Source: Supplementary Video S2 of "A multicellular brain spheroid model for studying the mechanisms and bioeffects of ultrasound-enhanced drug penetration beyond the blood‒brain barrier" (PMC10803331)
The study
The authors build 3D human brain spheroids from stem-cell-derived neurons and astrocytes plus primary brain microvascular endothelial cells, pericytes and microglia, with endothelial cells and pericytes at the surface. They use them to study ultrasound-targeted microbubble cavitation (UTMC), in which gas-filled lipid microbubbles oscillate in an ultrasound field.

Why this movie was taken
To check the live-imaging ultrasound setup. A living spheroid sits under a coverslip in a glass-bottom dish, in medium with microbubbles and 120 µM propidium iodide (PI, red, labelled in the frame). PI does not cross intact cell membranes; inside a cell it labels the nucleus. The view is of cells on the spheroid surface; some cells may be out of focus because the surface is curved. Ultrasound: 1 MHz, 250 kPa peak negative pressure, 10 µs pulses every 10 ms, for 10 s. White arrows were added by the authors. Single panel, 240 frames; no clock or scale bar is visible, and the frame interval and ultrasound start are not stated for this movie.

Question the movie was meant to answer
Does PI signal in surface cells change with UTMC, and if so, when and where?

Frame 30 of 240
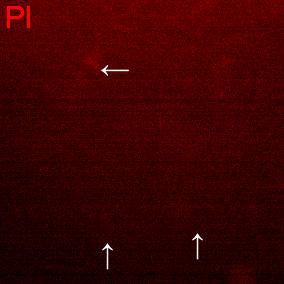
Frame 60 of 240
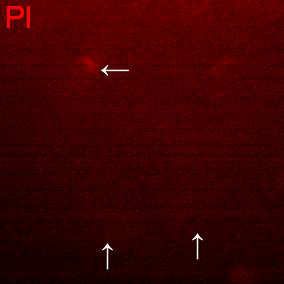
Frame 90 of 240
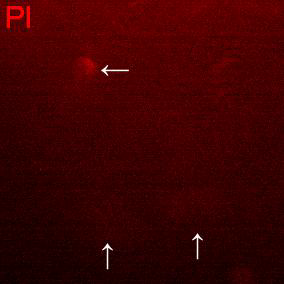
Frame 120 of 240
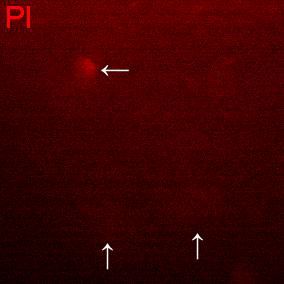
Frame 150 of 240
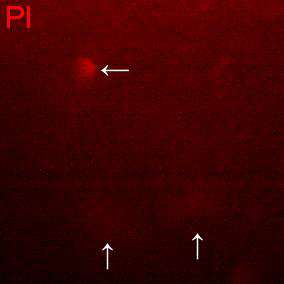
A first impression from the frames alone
PI stains a band along the spot-facing edge first, then fills a rounded compartment slowly from that side. Seen: the earliest clear staining (frames 28-60) is an oblique band lying roughly across the direction to the former dark spot. It becomes a crescent with a dimmer far side (frames 82-120) and is nearly even by frame 240. Known: free PI is small enough to cross a cell in seconds, but nucleic acid binding can slow its front. Inference: PI enters at one edge and saturates or is captured by nearby sites before reaching farther ones, probably inside the nucleus. If so, the early staining pattern records the side of injury after the bubble has gone. The frame interval is unknown, so the slowness cannot be given in seconds.

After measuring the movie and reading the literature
Dye lights injured cell's bubble-facing edge first
In the one cell that could be tested, a dye that enters only damaged cells lit the edge facing a vanished bubble-like spot before the rest of the cell, as already described in flat cultures, but the movie cannot show whether the dye spread inward or filled two neighbouring parts at different speeds.

An oscillating microbubble can tear a nearby cell; propidium iodide (PI) then enters and lights up on nucleic acid. The first reader proposed that PI stained the side of one cell facing a vanished spot first and then spread slowly, held back by binding.

What limits the claim comes first. Only one in-focus cell, in one movie, can be tested: 1 of 1. No other movie carries PI, and the other two arrowed cells are blurred with no visible spot. Two dark spots, not one, vanish between frames 9 and 10, and only one of them has a staining cell beside it; the other is partly hidden by the label. There is no nuclear counterstain, non-binding dye or no-ultrasound PI control.

Within that limit the observation holds. Signal starts as a narrow oblique band between the spot and the later body, whose area then more than doubles. Half-rise comes at frame 20 at 10 pixels from the spot and frame 127 at 24 pixels. The near edge is at its final level when the far part has 13-28%. Earliest staining points within about 15 degrees of the spot. A single pattern that merely brightens is rejected. Staining is not even at the end, is still rising, and the outer rim dims.

The mechanism is weaker. A model of two unmoving parts, a fast strip and a slow body, nearly fits (residual 2.15, noise 1.87-1.90) and reproduces most of the apparent inward movement. It misses the early gradient, and three parts are needed to reach noise, so a true front remains possible but not shown. After about frame 105 nothing clearly moves. Binding as the brake is untested; slow influx would serve as well. If the movie ran at the rate of the calcium plot, half-rise times span about 27 s, but that rate is inferred.

The paper says only that PI enters and labels nuclei; I looked at Figures 1-5, both supplement files and the relevant text and found no account of side, spread or timing. The nearest paper I opened already states, for HeLa cells, that PI starts next to the microbubble and spreads over 180 s; slow, one-sided propidium spread is also known after electric pulses. What is left is one spheroid cell with a finer arrival map: a new case of a known kind, of modest interest.

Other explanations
1. Two fixed parts (a thin rim, fold or cytoplasmic strip that plateaus early, and a body that fills slowly): about 0.4 and compatible with bubble-side entry. For: residual 2.15 against noise 1.87-1.90; its growth peak also shifts, 14, 14, 19.5, 21.5 px (data 14, 16, 17, 20.5, 21.5, 22, 22.5); its half-rise times are also graded (36 at 10-12 px to 132 at 24 px; data 20 to 132). Against: it misses the early gradient, and three maps are needed to reach noise (1.90). My first argument, that graded arrival excludes it, did not hold.
2. Entry side unrelated to the spot: about 0.25. A 15 deg match arises by chance about 1 time in 12 for one cell (inference); the other spot gives no second case.
3. Slow influx through an unsealed injury sets the pace, not binding: about 0.35, not separable; the body still rises at frame 240.
4. One fixed chromatin or tilt pattern: rejected, residual 5.57. About 0.02.
5. Cell or focus shift: may explain the dimming rim, not the doubled area; sharp landmarks move 0.1 px or less. About 0.05.

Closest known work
Nearest: PMC5832802 (opened). In HeLa cells PI delivery originates in the immediate vicinity of the microbubble at ultrasound onset and then diffuses to other areas over 180 s, while a neighbour without a bubble is unaffected. Same: bubble-side first, slow spread. Different: 2D culture, 12 frames/min. Left as new: one spheroid-surface cell with arrival times per distance and an edge that plateaus while the body still fills.
PMC5910485 (opened): electropermeabilised U-937 cells; propidium asymmetric, middle equal only after 60 s; binding discussed, cause left open. 
PMC12111609 (opened): PI as poration tracer in HUVEC; no intracellular gradient in the passages read.
PMC12663178 (abstract only): distance dependence between bacteria, not within a cell.
PMC9117937 (not available).

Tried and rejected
Single fixed pattern: rejected. Drift, saturation, repeated frames, background: not the cause. My argument that graded arrival and a moving growth peak exclude two fixed parts: withdrawn after the constrained fit. An unconstrained two-part fit reached 1.90, at noise. Front law: exponent 0.81-0.92 depending on assumed start, not usable. Second vanishing spot as a repeat: no staining followed, partly masked by the label. Lower cells: too blurred. Other movies: no PI.

